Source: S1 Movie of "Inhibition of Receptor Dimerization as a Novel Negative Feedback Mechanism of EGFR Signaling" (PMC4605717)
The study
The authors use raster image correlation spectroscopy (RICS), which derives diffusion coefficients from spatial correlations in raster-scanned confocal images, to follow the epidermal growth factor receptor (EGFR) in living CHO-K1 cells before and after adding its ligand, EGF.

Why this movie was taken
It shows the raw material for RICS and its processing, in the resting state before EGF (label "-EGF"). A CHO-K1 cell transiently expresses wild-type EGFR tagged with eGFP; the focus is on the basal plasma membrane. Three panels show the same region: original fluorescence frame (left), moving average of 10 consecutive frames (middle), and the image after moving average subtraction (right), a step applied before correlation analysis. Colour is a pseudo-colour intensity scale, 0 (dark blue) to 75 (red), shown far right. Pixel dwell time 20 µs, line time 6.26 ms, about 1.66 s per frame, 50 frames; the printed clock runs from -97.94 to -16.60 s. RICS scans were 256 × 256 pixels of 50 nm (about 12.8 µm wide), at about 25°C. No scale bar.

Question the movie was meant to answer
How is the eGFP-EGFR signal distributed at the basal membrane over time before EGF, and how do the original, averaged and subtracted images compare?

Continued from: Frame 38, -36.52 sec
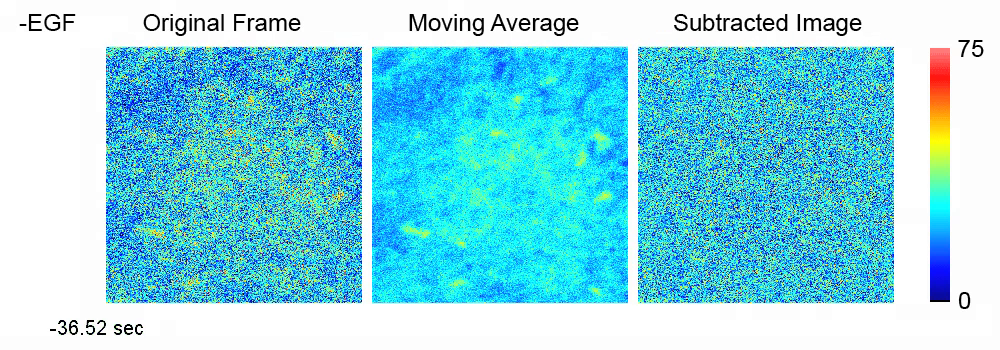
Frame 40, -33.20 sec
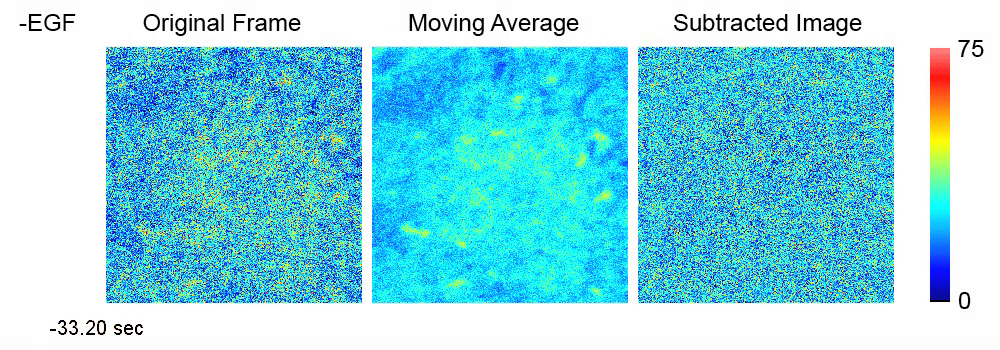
The resting membrane keeps its receptor layer and long-lived receptor-rich sites, while two small sites gain eGFP-EGFR. One lies about 4 µm from the compact punctum beside the receptor-poor patch. It strengthens in the average and in successive single scans, and its centre has shifted a few tenths of a micrometre over the last few averages, so it may be a slowly moving structure that is also filling or coming into focus. The other, about 1.5 µm from the mid-field punctum, is at background in the first scan and rises above it in the last. Its average anticipates this, because each average also pools the scans that follow.

The mid-field punctum falls to background and the bar is weaker in that last scan, so a uniform focus shift does not readily explain the gains, though a tilt or noise could. At typical EGFR mobility, the surrounding layer could supply a site this small in under a second. Any lasting gain would therefore depend on local retention. With only two of ten scans replaced, this remains tentative.

The mid-field punctum and the bar stay clear in the averages, so one weak scan there is not yet receptor loss.

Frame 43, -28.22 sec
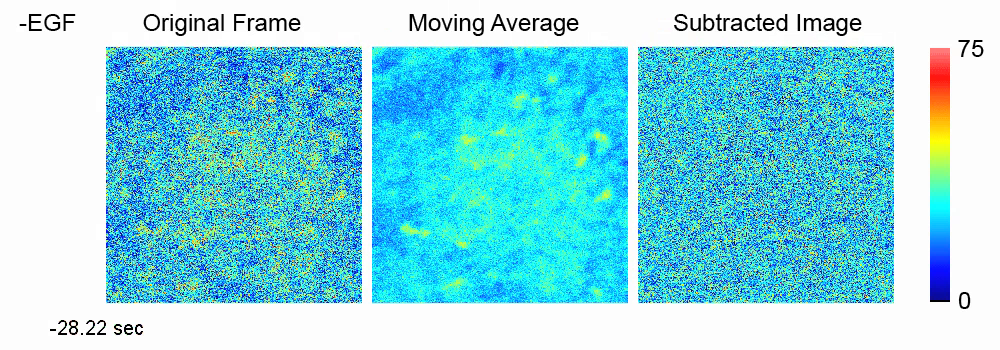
The resting membrane keeps its receptor layer and long-lived receptor-rich sites, while the receptor-rich sites near mid-field rearrange. The site about 1.5 µm from the mid-field punctum is now bright in all three single scans and strengthens and broadens in the average, so its gain has clear support. The mid-field punctum itself reappears 0.3 to 0.4 µm away from where it has been, on the side toward the receptor-poor patch, and holds there in successive scans. A small vesicle, tubule or cluster may have shifted, or an adjacent trap may have filled as the first emptied. A bulk movement of the cell is unlikely, since the sites beside the patch do not shift with it.

The other site that seemed to be filling, about 4 µm from the compact punctum, stays bright. A faint new punctum also emerges in the average just under 1 µm from the neighbour of the mid-field punctum. With three of ten scans replaced, a few bright scans could still explain it.

The bar looks more like two lumps again. Its inner part weakens in single scans while its outer part holds, which leans toward adjacent clusters or a structure shifting outward.

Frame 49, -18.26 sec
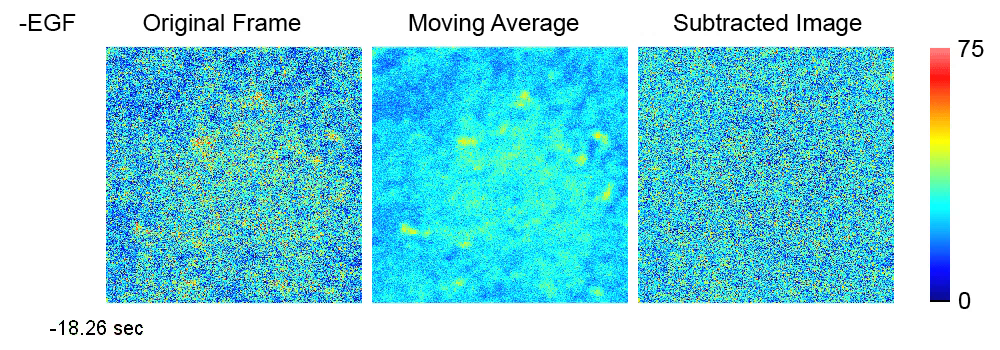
The resting membrane keeps its receptor layer and long-lived sites, while small receptor-rich sites near mid-field are rearranging. With six of ten scans replaced, the evidence is better than in recent steps. The site about 1.5 µm from the mid-field punctum now averages as a compact, bright patch and stands out in the last scan, so its gain looks sustained. The mid-field punctum keeps its signal at the position it shifted to, about 0.4 µm from its earlier place, dimming only slightly in the last averages.

The site about 4 µm from the compact punctum, which had filled some 15 to 20 s ago, falls back to background in the last scans. Receptor may have left a temporary trap, or a vesicle may have left focus; no sideways track is clear.

The mid-field punctum's neighbour strengthens and its centre shifts about 0.2 µm toward its faint companion, which disappears as a separate spot. This weakens my suggestion of a second independent trap: the two may have merged, or one small tubule or cluster may have changed shape. Such a slow shift, far below free receptor diffusion, suggests receptor held in a structure.

The inner half of the bar weakens while the outer half brightens, favouring separate clusters or a structure moving outward over one rigid fold.

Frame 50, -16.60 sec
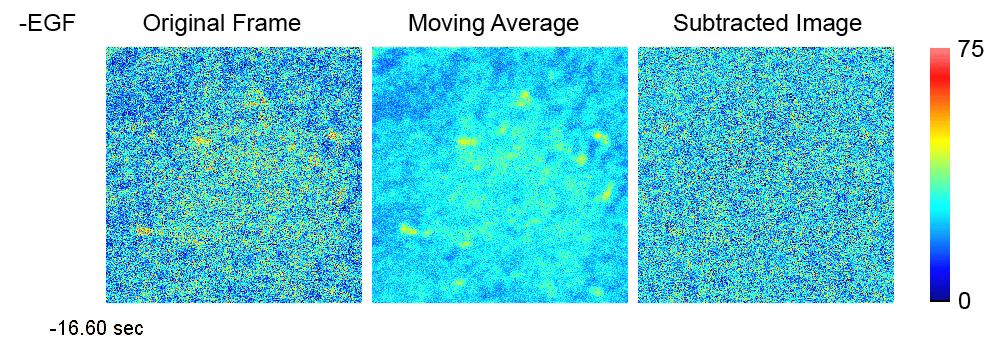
The resting membrane keeps its receptor layer and long-lived receptor-rich sites, and no lasting gain or loss of eGFP-EGFR is visible over this one scan. The bright half of the bar flares in the single frame, but its average hardly changes. The subtracted image shows a faint, coarse imprint there, as expected if the site is briefly above its ten-scan mean, although photon noise is also larger where the signal is brighter.

The mid-field site that had been gaining receptor stands out again in place, further supporting retention. Its neighbour toward the field edge is more diffuse in this scan only, within its usual flicker.

As recording ends, before EGF, the membrane appears to combine a broad, probably mostly mobile receptor layer with a few sites retaining or continually exchanging receptor. Several have lasted most of the 81 s. Subtraction suppresses these slow features, leaving a grain in which fast diffusion can be sought by correlation.

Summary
The basal membrane of this resting CHO-K1 cell carries a broad layer of eGFP-EGFR, probably mostly mobile, with a few brighter sites that retain or continually exchange receptor. From other work, unliganded EGFR is mostly autoinhibited and diffuses at about 0.1–0.3 µm²/s (0.11 µm²/s for EGFR-eGFP in CHO cells, PMC6650801), too fast to follow between 1.66 s scans.

From -97.94 to -16.60 s the layer and its receptor-poor areas persist. Layer signal falls about 7% by -71 s, then recovers to about 4% above its start by -20 s, so bleaching or internalisation is not steadily draining it; slow focus drift is a likely cause. Two sites beside one receptor-poor patch, another about 2 µm away and one near the field edge last throughout. The compact punctum beside the patch loses almost half its excess signal, mostly between about -81 and -40 s, while its irregular neighbour loses little.

Smaller sites come and go. A mid-field punctum appears near -91 s, empties by -66 s, refills within about 0.2 µm of the same place near -46 s, then shifts about 0.4 µm near -31 s. Across the field, one of two early puncta is lost by about -73 s while a new site, filling from about -88 s, lengthens toward the field edge into a bar about 1.6 µm long whose outer end is finally the brighter.

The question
The movie answers this clearly for how the images compare, but only partly for receptor behaviour. Single scans show receptor across the field, but photon noise hides most structure. Ten-frame averages, centred on each scan, reveal an uneven layer with sites roughly 0.5–1 µm across; -97.94, -78.02, -59.76, -39.84 and -16.60 s show both persistence and rearrangement. Subtracted images lose the gradient and nearly all these sites, leaving grain redrawn each scan. Faint imprints remain when a site departs from its ten-scan mean (-81.34, -16.60 s). By eye, the grain cannot be divided into diffusing receptor and noise, and this movie gives no diffusion coefficient or EGF response.

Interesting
1. Receptor-rich structures creep outward or sideways by 0.4 to 1 µm over tens of seconds, far slower than free receptor. The bar and the shifting mid-field punctum could be slowly moving vesicles or tubules, or successive sites filling and emptying. Rearrangement is fairly certain, identity is not. Test: TIRF with clathrin, caveolin and endosome markers, plus single-particle tracking.

2. Long-lived and short-lived receptor-rich sites coexist before EGF, and one place emptied and refilled. They may be different structures, or one type with varied lifetimes; in other cells, coated pits last about 1 min and flat clathrin plaques several minutes (PMC2731173). Persistence is well supported; the briefest gains and losses are less so, given noise and focus. Test: a membrane-dye reference to detect folds and focus shifts, FRAP at sites to measure exchange, and actin or clathrin perturbation.

3. Bright sites border a persistent receptor-poor patch. Receptor might be excluded there by an adhesion or cortical barrier, or the membrane may lift from the glass. The association is visible, but with one patch it may be chance. Test: interference reflection or TIRF with paxillin and actin markers, across many cells.

